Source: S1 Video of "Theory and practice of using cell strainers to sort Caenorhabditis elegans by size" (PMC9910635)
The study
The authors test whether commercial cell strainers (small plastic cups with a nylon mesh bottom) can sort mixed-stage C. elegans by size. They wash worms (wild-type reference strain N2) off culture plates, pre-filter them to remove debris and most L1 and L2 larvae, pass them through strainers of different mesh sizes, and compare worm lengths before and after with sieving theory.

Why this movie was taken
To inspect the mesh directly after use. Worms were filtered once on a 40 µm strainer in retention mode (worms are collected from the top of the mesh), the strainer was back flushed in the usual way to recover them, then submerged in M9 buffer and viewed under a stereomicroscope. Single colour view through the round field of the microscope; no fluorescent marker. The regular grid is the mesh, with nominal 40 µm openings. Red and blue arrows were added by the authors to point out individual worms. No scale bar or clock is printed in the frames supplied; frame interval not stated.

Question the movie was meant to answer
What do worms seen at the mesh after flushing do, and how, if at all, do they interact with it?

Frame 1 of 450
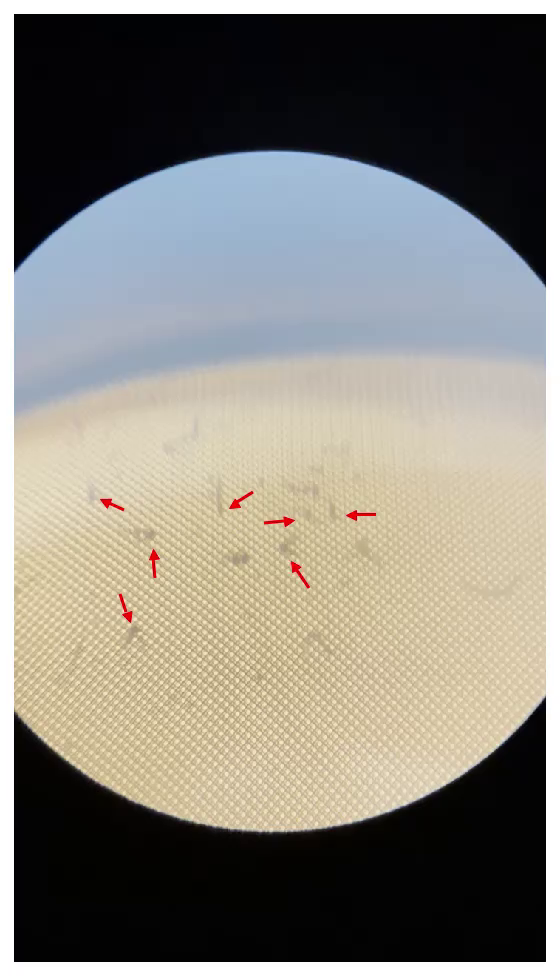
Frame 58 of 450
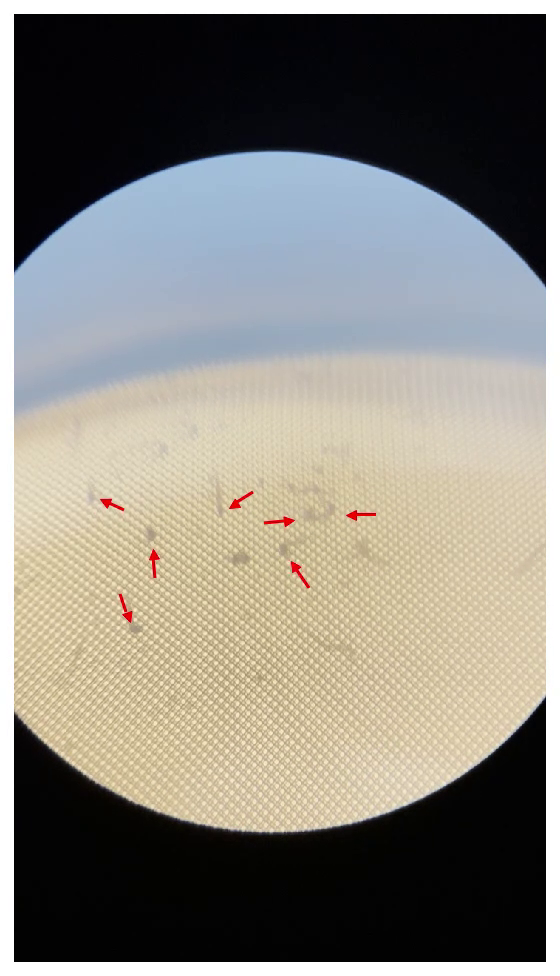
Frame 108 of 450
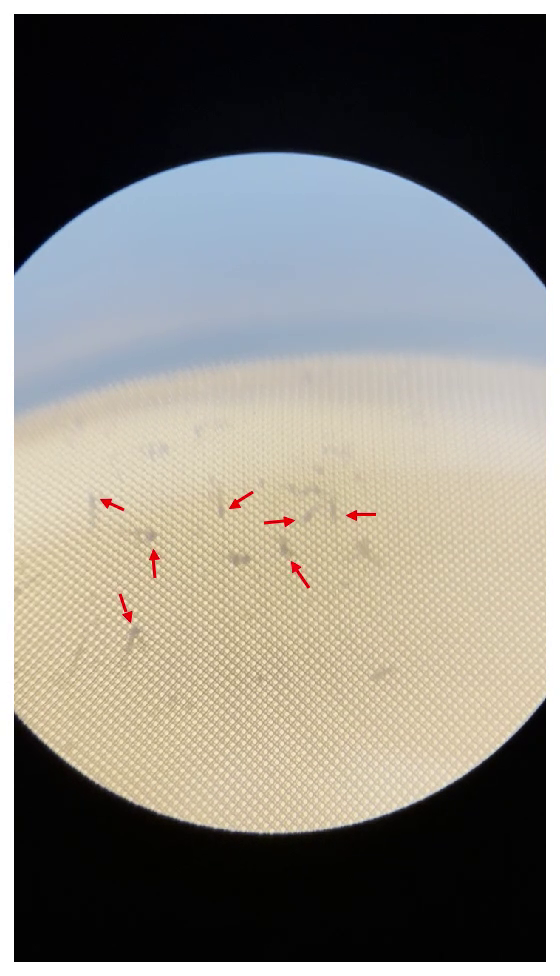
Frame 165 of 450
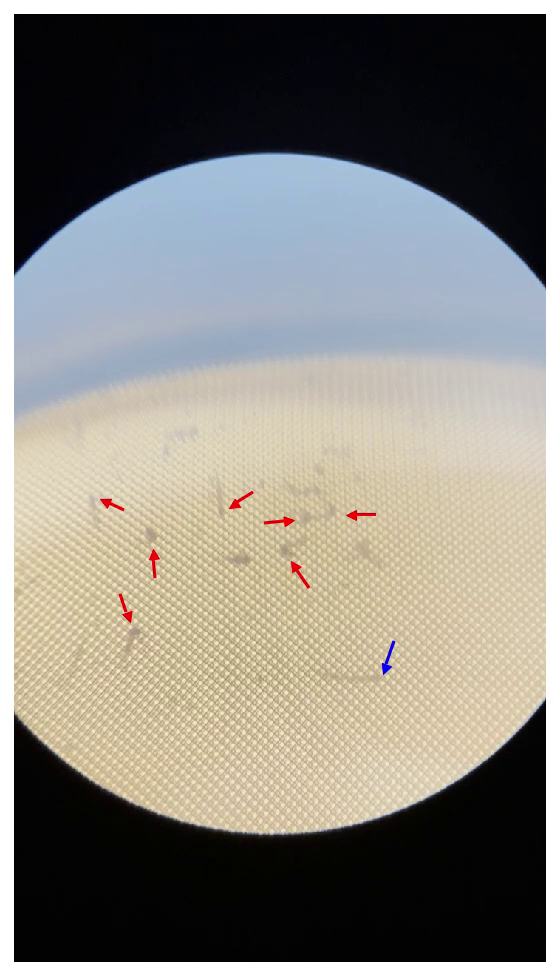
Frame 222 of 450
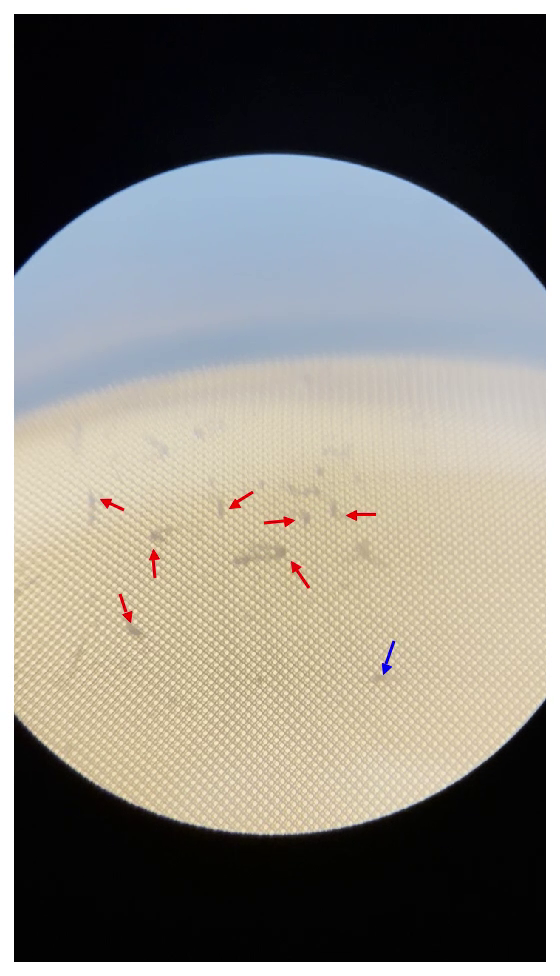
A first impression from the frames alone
The coiling may be the capture event itself, not a turn that came before it. Seen: the worm stops travelling by about frame 77, very near the later hinge. It then forms a U, a ring and a compact body there before the side-to-side pivoting starts. The notes read this as a turning manoeuvre followed by capture. Inference: an end may already have touched or entered the mesh at about frame 77, so the deep slow bends would be a response to contact or a failed withdrawal. That would make capture a staged process of contact, struggle and locking.

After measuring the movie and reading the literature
A swimming worm coils, then snags in mesh
One worm swimming over a sieve stopped travelling, curled up and slowed for about 20 video frames while both its visible ends were still away from the hole that later held it, so an end was probably caught only after the curl had formed.

What cannot be settled comes first: the movie gives no depth, head and tail are not distinguishable, and one tip disappears inside the coil at frames 92-102. Contact and entry into the pore are therefore inferred. Everything here concerns one worm and one event.

The described sequence is real. With the mesh registered and subtracted, the worm curls at frames 65-69, shortens, opens into an S at 75-80, a U at 82-91 and a ring at 92-102, collapses at 104-107, then swings about one pore. It stops fully at about 82-84, slightly later than written.

The first reader inferred that an end might already be held at frame 77. Then that end should be at the later hinge. It is not: the S misses the hinge pore, and when the U forms it is mid-body that crosses it, with both tips 3-4 pitches away through frame 91. Across 77-91 both tips shift by more than one pitch. But the left tip moves less than a pitch in 77-88 and the whole worm is nearly still in 83-88, so the ends were not moving freely throughout.

The hinge pore darkens in two steps, at about 82-83 and 102-104, and stays dark to the end. The second step precedes the hinged swinging. The enlarged ring suggests, without proving, that the right end curled round towards the hinge just before this. I infer an end was held after frame 91, most likely at 102-106. Darkness alone proves nothing, since pixels under the free worm can be as dark.

Something does slow at about 82. Shape change falls below all 56 overlapping earlier windows, and un-normalised change more than halves. Mid-body contact could do this. So could a spontaneous turn: the worm had already made a ring while travelling, bent slowly before contact, and kept one pore covered for 24 frames while free; its beat stayed slow after capture too. With only three or four independent earlier windows, I favour the ordinary turn, about 60 to 30.

The source caption already says a swimming worm gets caught and suggests active interaction; the figures and tables opened add no staging. Touch-evoked changes in worm movement are known. What remains new is a timing description of one capture: observation confirmed, early end-capture rejected, staged contact possible but unproven.

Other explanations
Exclusive alternatives.
1. An end already held at about f77 (first reader's inference): neither tip is at the hinge and both later shift by more than a pitch. About 3%.
2. Mid-body contact or partial snag at about f82 slows the worm, then an end locks (weak staged version). For: steady pore plateau, near-still centroid, shape change about half that before. Against: pore dwell of 27 frames is barely above a 24-frame dwell in free swimming; the cause cannot be seen. About 30%.
3. Spontaneous deep turn or brief slowing, with the end caught by chance as the coil closes. For: ring and compact shapes already at f65-73; bends already slow (extension maxima f20, 40, 55, 79); left-swing onsets still 30-36 frames apart just after capture, then about 16. Against: slowest stretch of this worm's free record, though that record holds only three or four independent windows. About 60%.
4. Drift, focus, brightness or repeated-frame artefact: about 2%.
5. Other, such as flow or a hidden second worm: about 5%, untested.

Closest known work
Nearest: PMC9910635 (opened; source). Same event and the idea of active interaction. Left as new: only the frame-by-frame order (arrest, coil with ends away, then end-hinging) in 1 worm.
PMC2430527 (opened, passages): wild-type worms sense posts by gentle touch in a liquid-filled array and speed up their oscillation; here the worm slows, and no pore capture is involved.
PMC3614513 (opened, passages): touch-evoked reversal and omega turn; similar deep bend, but not a mesh.
PMC2834598 (opened, passages): swimming alternates with quiescence lasting minutes; supports slowing without contact, but on a much longer scale.
PMC7020171 (opened, passages): worms trapped in paper pores after growing; not a swimmer being caught.
PMC5030097 (search abstract only, not opened): spontaneous coils.

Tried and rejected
Failed or partial scripts: missing module; shape error after registration. Phase correlation gave a false one-frame 6 px jump at f80-81, replaced by restricted search. Pore dwell time as proof of attachment: rejected, 27 against 24 free frames. Pore darkness as proof of entry: rejected, free worm reaches -34. Red-arrow worms as a beat control: unusable, low-frequency drift dominates most boxes. Automatic tips fail in the closed ring; an enlarged frame-by-frame view of f89-106 was suggestive, not decisive, for the right tip. Shape-change metric could be lowered by overlap or foreshortening; visible mass fell only modestly (4164 against 4479-4979) while un-normalised change more than halved, but this confound is not fully removed.

